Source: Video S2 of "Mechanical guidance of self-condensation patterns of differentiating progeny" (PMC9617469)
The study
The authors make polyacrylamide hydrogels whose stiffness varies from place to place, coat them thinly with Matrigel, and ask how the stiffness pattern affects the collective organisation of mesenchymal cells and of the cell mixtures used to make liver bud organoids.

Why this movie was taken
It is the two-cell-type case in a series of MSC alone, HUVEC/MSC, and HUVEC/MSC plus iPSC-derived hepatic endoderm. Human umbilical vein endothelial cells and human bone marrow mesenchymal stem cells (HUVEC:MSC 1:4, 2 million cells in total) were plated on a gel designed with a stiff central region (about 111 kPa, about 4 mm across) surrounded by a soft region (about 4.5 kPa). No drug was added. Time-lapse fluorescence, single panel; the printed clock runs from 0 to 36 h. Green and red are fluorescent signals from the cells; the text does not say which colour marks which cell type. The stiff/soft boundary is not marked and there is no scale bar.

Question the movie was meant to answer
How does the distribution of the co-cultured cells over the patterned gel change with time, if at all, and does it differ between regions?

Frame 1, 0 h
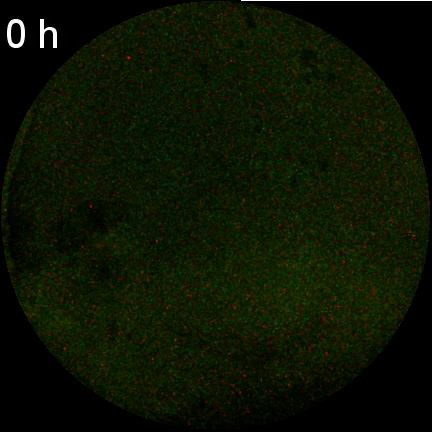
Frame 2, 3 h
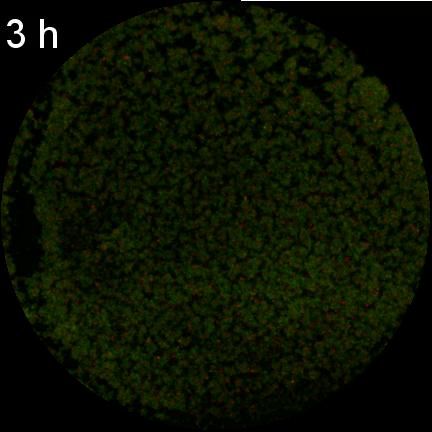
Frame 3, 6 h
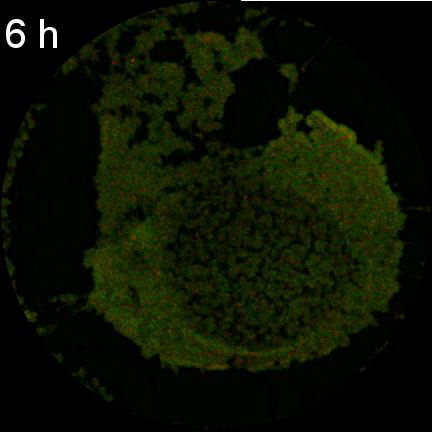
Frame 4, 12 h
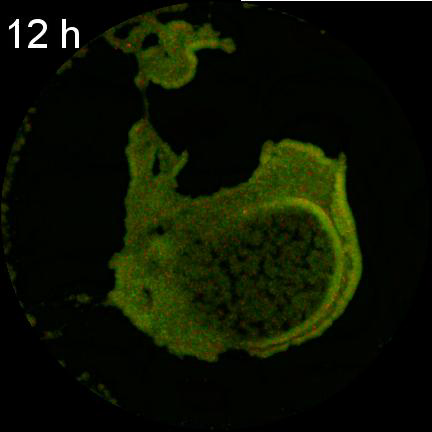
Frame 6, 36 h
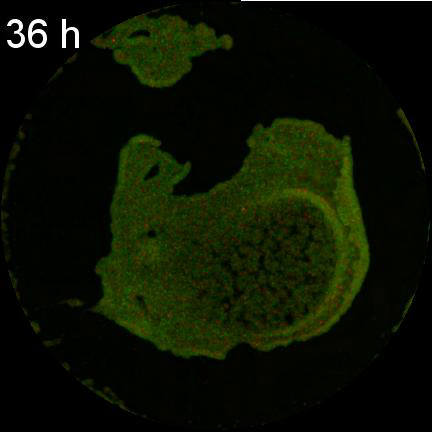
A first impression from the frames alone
Rims relax and shrinkage stops in a disconnected piece as well as in the main sheet, so the central patch may not be what stops collapse. Frames: at 12 h the separate piece has bright, dense borders like the main sheet. By 36 h its borders have faded, its holes have partly closed, and it has not condensed into a ball. It contains no clumped patch. Inference: if it sits on soft gel, anchorage to a stiff centre cannot explain its arrest. A change shared across the dish, such as waning MSC contractility, maturing adhesion or new matrix, would affect both pieces. The notes give patch anchorage more weight and do not use this internal comparison. Caveat: the piece may be held by the dish margin, and the two were joined by a strand at 12 h.

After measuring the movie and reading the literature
Two cell sheets smooth out; control fails
In one dish, both the main cell sheet and a smaller separate piece lost their dense bands between 12 and 36 hours and neither shrank further, but the paper's wider view shows the small piece still touching cells at the dish margin, so it cannot show whether the stiff centre matters.

The test that this idea needs, a piece of sheet free of both the stiff centre and the dish margin, does not exist in this movie. That comes first because the proposed internal control depends on it.

What is seen: in one dish, endothelial and mesenchymal cells form a main sheet around a loosely clumped patch and leave a smaller piece near the margin. Between 12 and 36 h both lose their dense bands (2 of 2 sheets; 95th percentile over median 1.61 to 1.26 in the piece, 1.94 to 1.64 in the main sheet). Filled area does not fall: +3 to +9% in the piece, +13% in the main sheet. The piece's holes shrink and it does not ball up. The patch does not dim (46 to 50), so bleaching is not the whole story. The 24 h frame repeats 12 h, so there is one real interval.

Several numbers go against a simple 'rims relax' reading. The piece's rim fades only in step with its interior at two of three thresholds. It loses 11% of its signal, red more than green. Rising solidity could be slow rounding. At 6 h the piece is still part of the main sheet, so whether its shrinkage 'stopped' cannot be measured.

The interpretation fails for a plainer reason. The movie is cropped to a circle. Figure 5A is wider, and in 6 of 6 panels from 8 to 36 h the piece appears, by eye, to join a ring of clumped cells at the periphery. That the contact bears load is inferred. With both sheets apparently moored, the piece says nothing for or against the stiff centre as the brake.

A change shared by both sheets of this dish remains my best explanation, but cause is untested: waning pull, growing adhesion and ordinary spreading are not separated. The connecting strand breaks between 10 and 18 h and may add recoil.

The two companion movies, of other mixes, do not repeat it. MSC-only cells keep shrinking. In the three-type mix 3 of 4 soft-zone islands shrink 32-42% from 18 to 36 h against 24% for the central condensate; the fourth shrinks 8%.

The paper shows these events in Figure 5A without discussing them; Figure 5C has a small late rise within its errors. Sheets moving between retraction and spreading as contraction and traction compete is known theory (PMC8786814). What is left as new is small: two measured sheets in one dish, and the finding that the crop hides the piece's margin contact.

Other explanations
1. Mooring stops both pieces (about 0.45 as the reason for arrest; compatible with the best explanation, which concerns flattening). For: both appear moored; in the three-type movie 3 of 4 soft islands shrink more (32-42%) than the central condensate (24%). Against: island C shrinks only 8%; the mix differs; pinning alone does not predict the main sheet's 13% spread.
2. Strand rupture released tension (about 0.15 as main cause). For: strand lost between 10 and 18 h; piece centroid shifts 6-7 px. Against: the far lobe also flattens, and by eye widens from 18 to 36 h with no strand left.
3. Dye loss, bleaching or focus (about 0.15 as main cause of the piece's dimming, 0.07 for the main sheet). For: red falls more than green; piece sum -11%. Against: patch stays at 46 to 50; outlines and holes change; bands flatten relative to the median.
4. The piece is rounding up slowly (about 0.15). For: solidity up, holes closing. Against: filled area does not fall at any of three thresholds.
5. Soft gel alone lets an unanchored piece arrest (the reader's reading; about 0.1). Not tested. HUVEC/MSC islands in Fig S5C look little changed from 12 to 16 h, by eye and too short to judge.
6. Mislabelled frames: the 24 h frame is a duplicate, but 36 h matches the figure's 36 h panel.

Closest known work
Nearest: PMC9617469 (source; opened): same dish and the cell-cell versus cell-gel force balance. New here: only the measured 12-36 h flattening in two sheets, and that the movie crop hides the piece's margin contact.
PMC8786814 (opened at passages): theory in which traction against contractility sets spreading or retraction of monolayers, including contraction followed by spreading on stiffness gradients. Differs: theory tested on epithelia; no co-culture, no moored pieces.
PMC5340403 (opened at passages): liver organoid formation as adhesion-cohesion balance; cells on very adhesive gels do not assemble. Differs: 24 h end-points.
PMC10008632 (opened at passages): contractile smooth-muscle sheets tear by holes and form clusters. Differs: no re-spreading in the passages read.
PMC8478414: abstract only, not opened.

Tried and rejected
Bleaching as the full cause: the patch does not dim. Frame 5 as a third time point: duplicate. Measuring Fig 5A panels: file not available to scripts, read by eye. Re-expansion of the piece: weak (+3 to +9%). Rim-specific fading of the piece: not supported by the rim/core ratio at two of three thresholds. Low-threshold areas: pieces merge at 15, so the strand was cut off by row limit. MSC-only brightness: not compared, saturation and changing background. A piece free of centre and margin, and a uniform soft gel with HUVEC/MSC: neither exists in the material. Searches found no report of relaxation in HUVEC/MSC condensates; open-access titles and abstracts only.

